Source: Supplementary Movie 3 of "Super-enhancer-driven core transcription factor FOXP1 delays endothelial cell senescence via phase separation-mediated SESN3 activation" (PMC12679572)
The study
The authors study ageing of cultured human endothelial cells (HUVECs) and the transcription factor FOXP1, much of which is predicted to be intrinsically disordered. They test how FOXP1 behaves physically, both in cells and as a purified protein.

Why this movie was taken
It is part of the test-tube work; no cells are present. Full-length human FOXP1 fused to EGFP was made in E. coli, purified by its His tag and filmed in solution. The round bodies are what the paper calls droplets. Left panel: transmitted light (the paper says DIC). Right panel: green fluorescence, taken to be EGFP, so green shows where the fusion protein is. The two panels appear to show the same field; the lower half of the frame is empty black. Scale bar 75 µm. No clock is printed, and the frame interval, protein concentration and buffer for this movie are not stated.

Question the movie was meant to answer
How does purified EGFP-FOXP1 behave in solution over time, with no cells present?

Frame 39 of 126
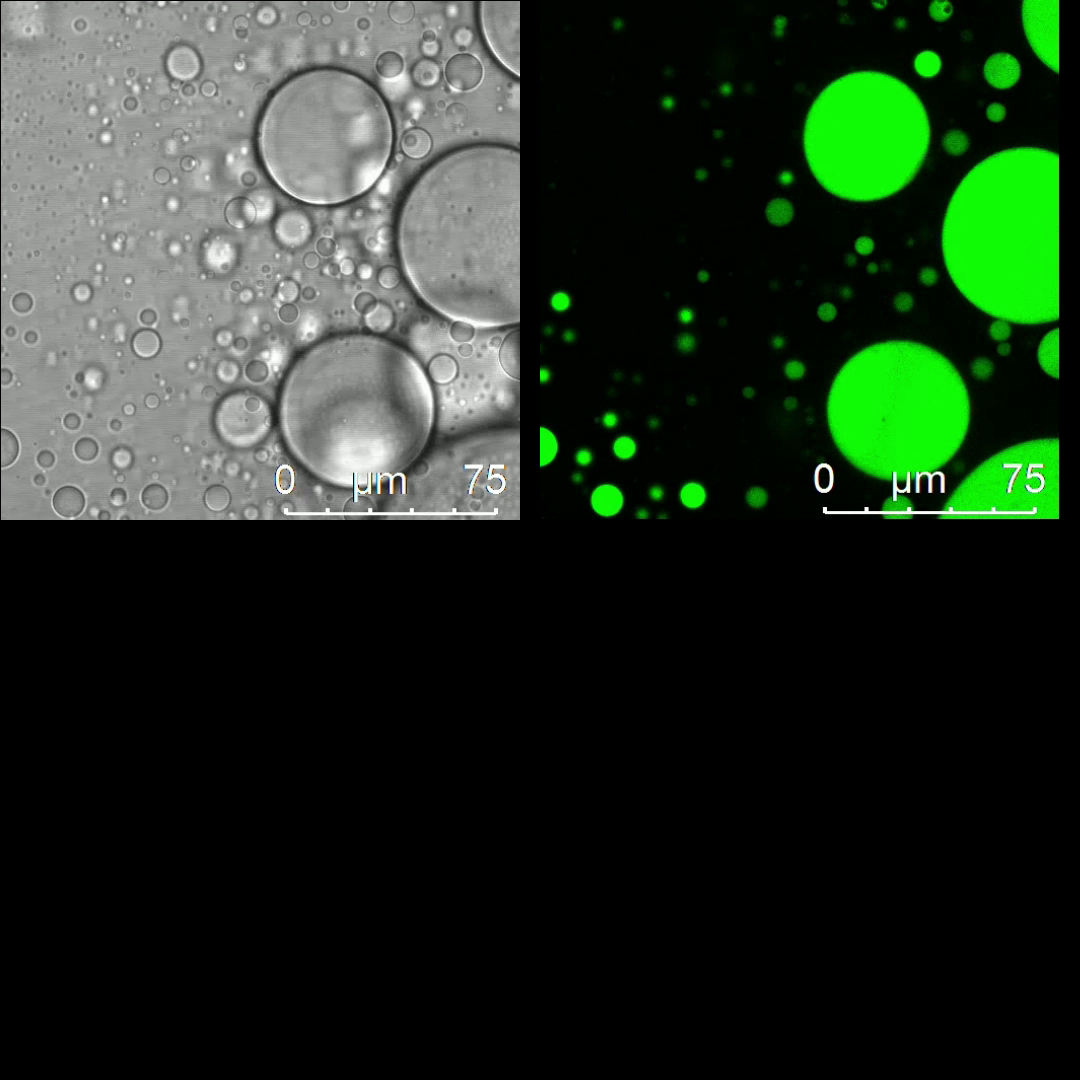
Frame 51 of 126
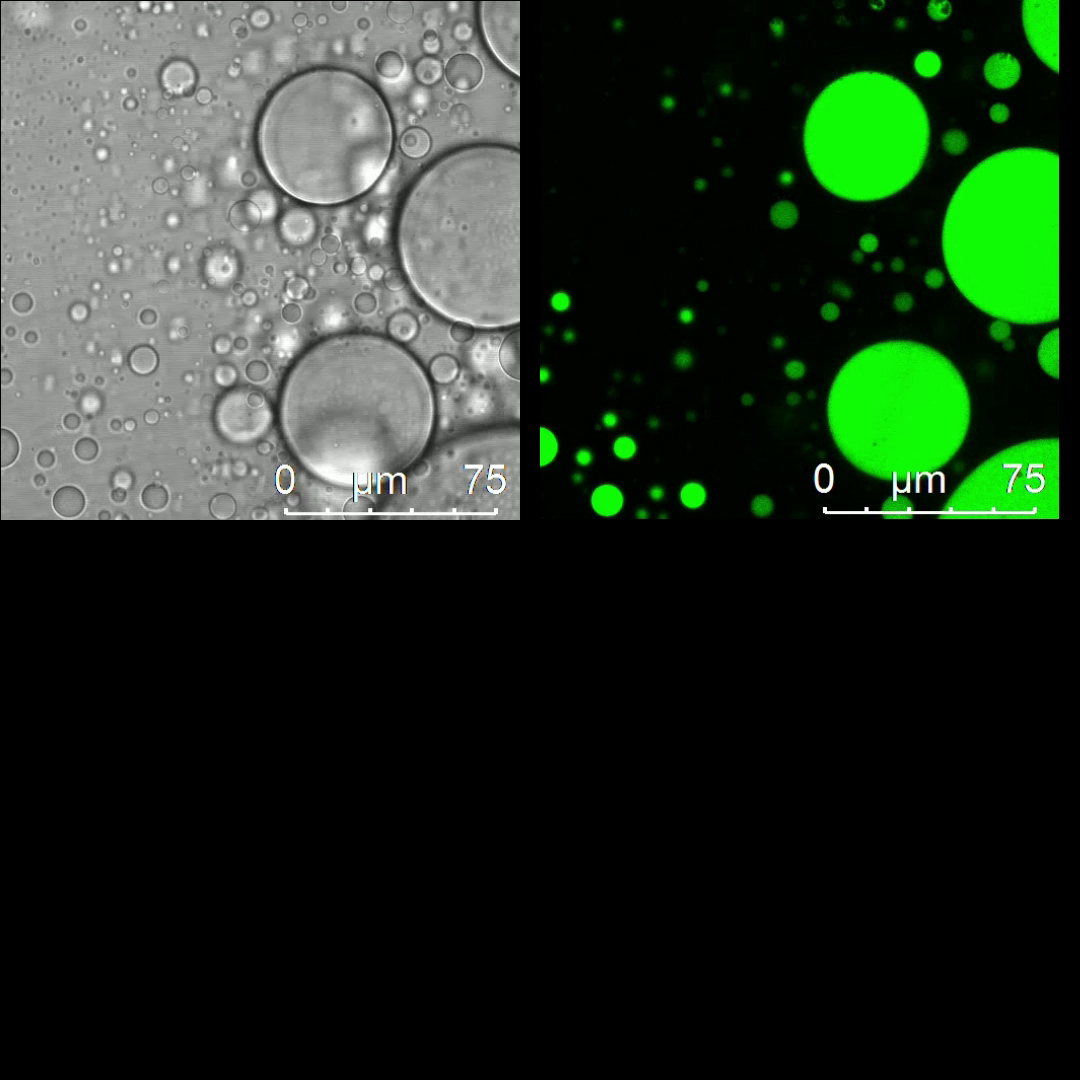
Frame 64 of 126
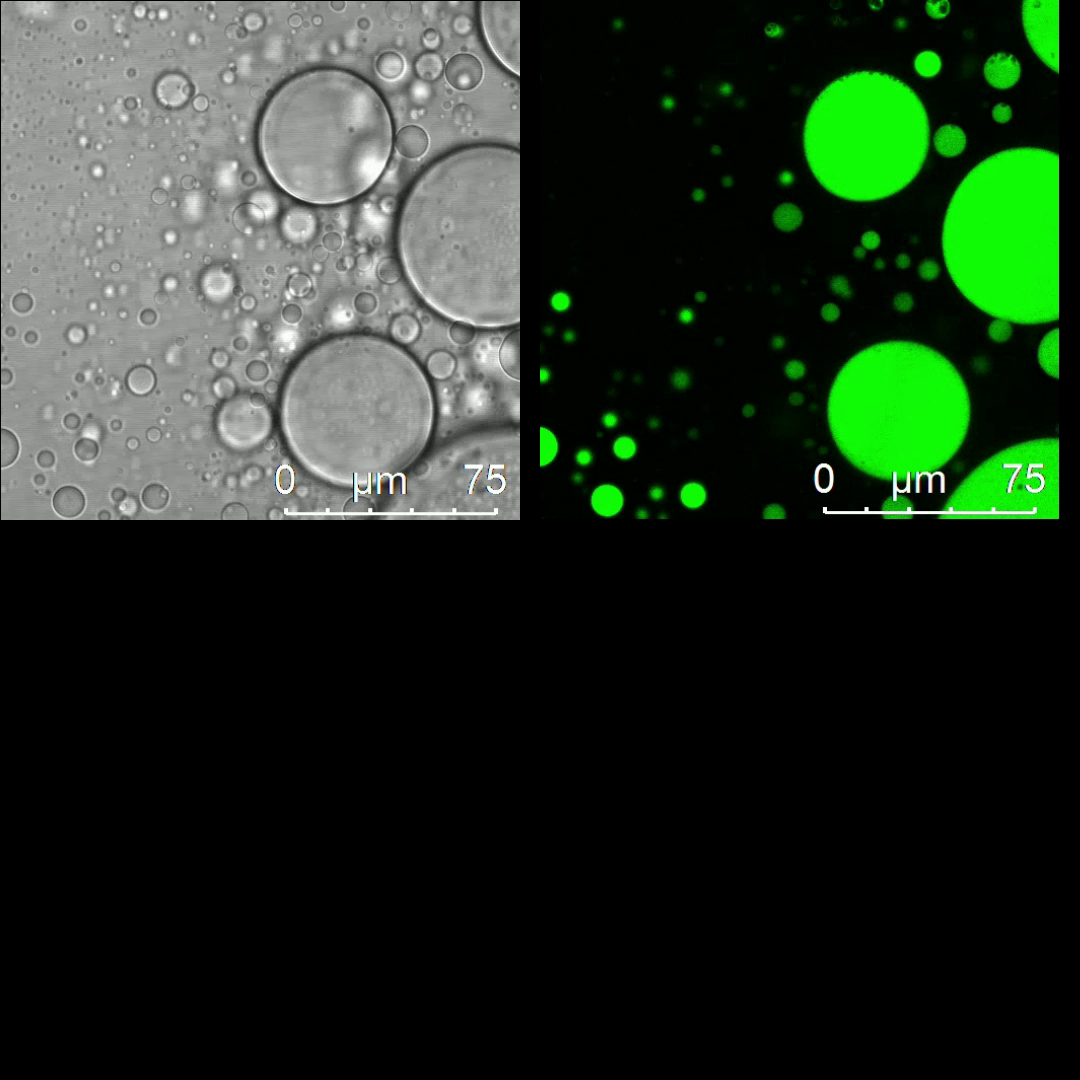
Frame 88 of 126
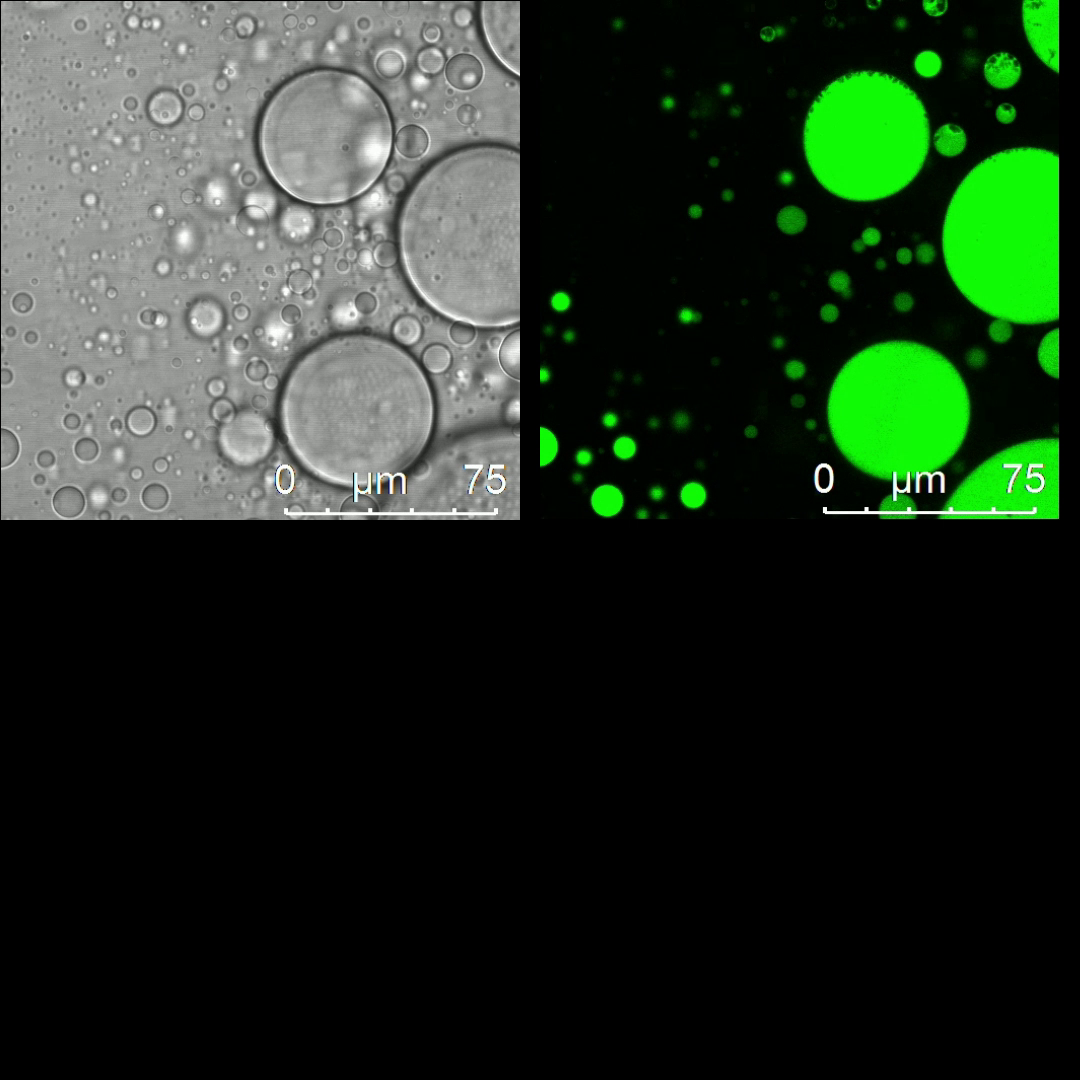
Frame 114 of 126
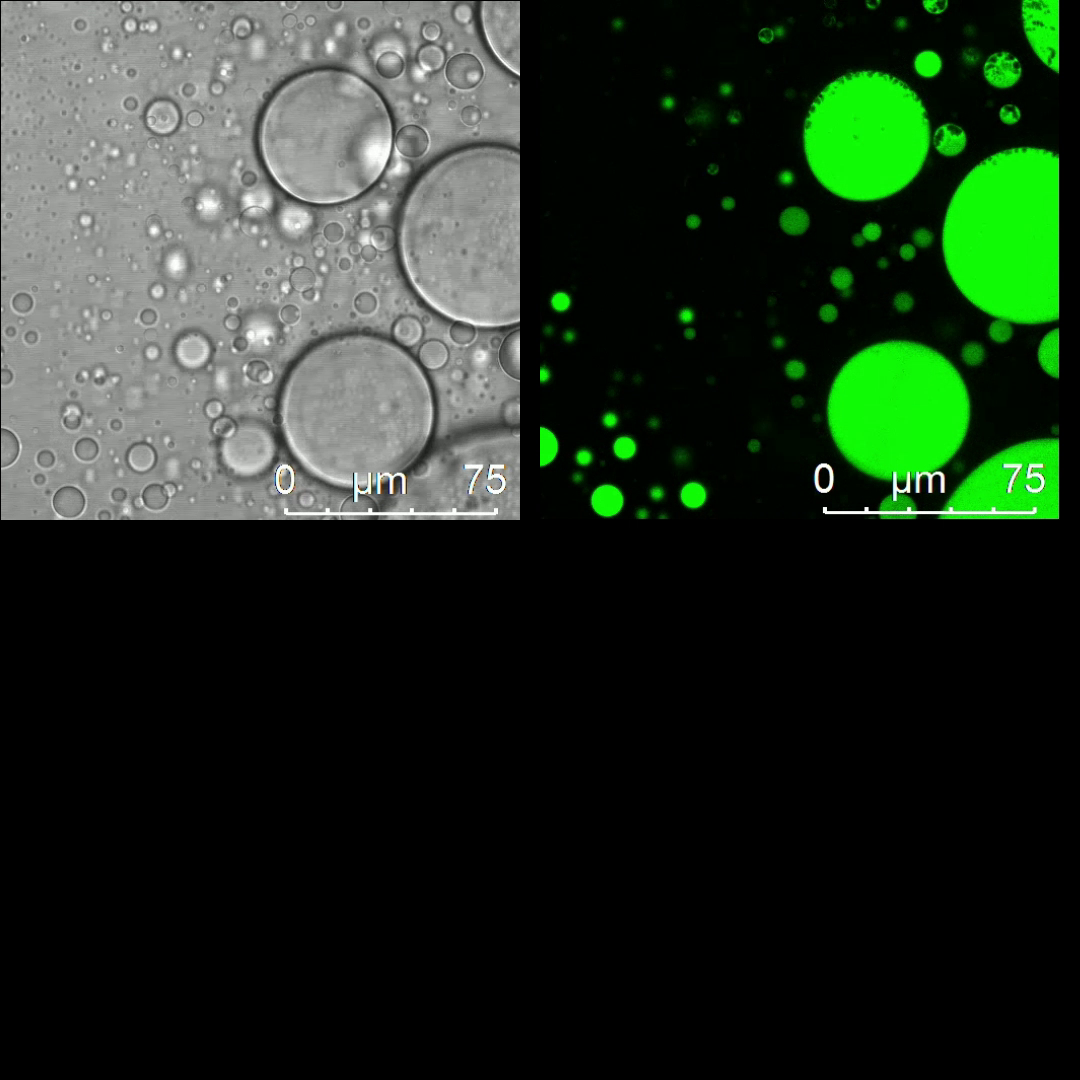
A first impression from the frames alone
Protein-poor pockets spread down the field as a front and open on the same side of most droplets. Seen: pockets are clear first in small droplets at the top (about frames 39-51), then on the fused droplet's upper rim (frame 64), in the droplet between the large bodies (frame 79), on the upper edge of the right-hand large droplet (about frame 88), and by frames 101-115 in tiny droplets to the left, roughly 60 µm below the top. Nearly every new pocket opens on the up-field side; the corner droplet is the main exception. Lower droplets stay smooth. Established: condensates can form vacuoles or lose wetting when salt, pH, temperature or concentration changes. Inference: a chemical or evaporation front enters from the top and destabilises the dense phase or its contact with the glass. Ageing alone would not predict a shared direction.

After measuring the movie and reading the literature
Holes open across protein droplets as a front
In one test-tube movie of purified FOXP1 droplets, dark protein-poor holes appear first at the top of the field and reach lower droplets later, usually on each droplet's upper side, as if something spread through the sample from one side; its cause was not tested.

The cause of what follows is untested. It is one field in one movie, without the sealed-chamber, imposed-gradient or depth images needed to settle it.

Purified EGFP-FOXP1 forms round droplets that fuse, which is why the movie was published. It also shows dark, protein-poor pockets opening in droplets at the top of the field from the third of its ten real images, then in droplets further down. The lowest stay smooth.

In 13 droplets, onset follows distance down the field (Spearman 0.93), not sideways position or size, and the front advances 11-12 um per image. By the last image 11 of 12 resolved droplets that the front has reached are pitted, and 0 of 7 small ones ahead of it are. Eight of 11 scorable droplets opened on the upper side; one opened sideways, one in scattered places and one weakly the other way. The big fused droplet is notched round its upper rim but not its lower half. Stage, droplet radii and brightness are steady, so drift, focus and bleaching do not explain it.

Some results go against a simple front. One bright, in-focus droplet well behind it stays smooth, though saturation could hide shallow pits. Five blurred spots could not be scored. Green tracking shows no steady downward flow. Transmitted light shows no clear pockets, so they may be shallow pits near the glass rather than cavities. Onsets were scored by eye, not blind.

My best explanation is that solution conditions changed from one side, by evaporation, incomplete mixing or inflow, and destabilised each droplet on arrival. A difficulty is that small molecules should even out over 60 um within seconds, so a slow supply or a threshold is needed. Loss of contact with the glass, driven by the same front, is the main rival. A scan-axis effect cannot be excluded.

The paper's text, Figures 5 and 6 and Figure S9 do not report the front; they show fusion, smooth droplets, and one static shell of a FOXP1 fragment. The other two movies are in cells and cannot test it.

The nearest paper I opened drives a sharp pH front across droplets, which swim and dissolve. Another shows that changed conditions make pockets inside condensates. What is left as new is only the combination: persistent pockets, in order of position, mostly on the facing side. This is a new case of a known kind and probably a sample-handling effect. It warns that these droplets were probably not in a steady, uniform solution while filmed.

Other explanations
1. The same front acting on contact with the glass (loss of wetting) rather than making internal vacuoles: about 22%. FOR: rim notches; no clear DIC match. AGAINST: droplet B becomes a shell with a dim interior. Test needed: z-stack, not available.
2. Ageing or gelation, each droplet on its own clock: about 8%. FOR: pits persist and grow; a fuzzy textured cluster appears; one droplet resists. AGAINST: position order and shared side.
3. Tilted sample with slow focus drift uncovering existing pits: about 4%. AGAINST: constant radii, no drift; pits grow in place.
4. Scan or light damage, or display scaling: about 6%. The scan direction is not stated, so a bias along the scan axis cannot be excluded. AGAINST: seven resolved lower droplets and the large lower one stay smooth in the same scanned field; brightness did not fall.

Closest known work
NEAREST, PMC11082165 (opened, passages): a sharp pH front driven through BSA-PEG droplets, drawn top to bottom; droplets swim and dissolve. Same: a front crossing a droplet population. Differs: deliberate, and ends in dissolution; the passages read describe no persistent pits.
PMC9908939 (opened, passages): changed composition or temperature nucleates dilute-phase pockets inside condensates that cannot follow. Same: protein-poor pockets. Differs: condition changed for the whole sample, more pockets in larger condensates; here onset did not depend on size.
PMC4756681 (opened, passages): electric field makes vacuoles at random sites, with one-sided dye entry. Differs: field-driven.
PMC12373509 (opened, passages): sharp linear fronts inside DNA condensates. Differs: within single condensates.
PMC11145189 (opened, passages): adhesion to glass can alter condensate properties; relevant to rival 1.
PMC10275875 (search abstract only): enzyme-made vacuoles in DNA droplets.
LEFT AS NEW: only the combination, in one uncontrolled movie: persistent pockets opening in order of position and mostly on the facing side.

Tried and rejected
Global-threshold hole fractions counted edge shading and gave non-zero values in early images and in unpitted droplets; replaced by rim roughness and local contrast. A check counts still carry shading in A, corner, B, E, right and 301_279, so their absolute values are not used. Closed-basin depth misses open pits in H and I (0.03, 0.04), no higher than smooth droplet 254_220 (0.05); those two rest on the images and the upper-lower difference. Edge width did not separate blurred from pitted droplets cleanly: H is pitted with a 6.6 px edge, so the unscored group was chosen by eye. My earlier reading of several bright small droplets as resistant is withdrawn: they are blurred and unscorable, leaving one clear exception. Steady downward flow: not supported by green tracking. DIC as independent proof of the pockets: failed. Focus drift and size rejected. The video is compressed and partly saturated.

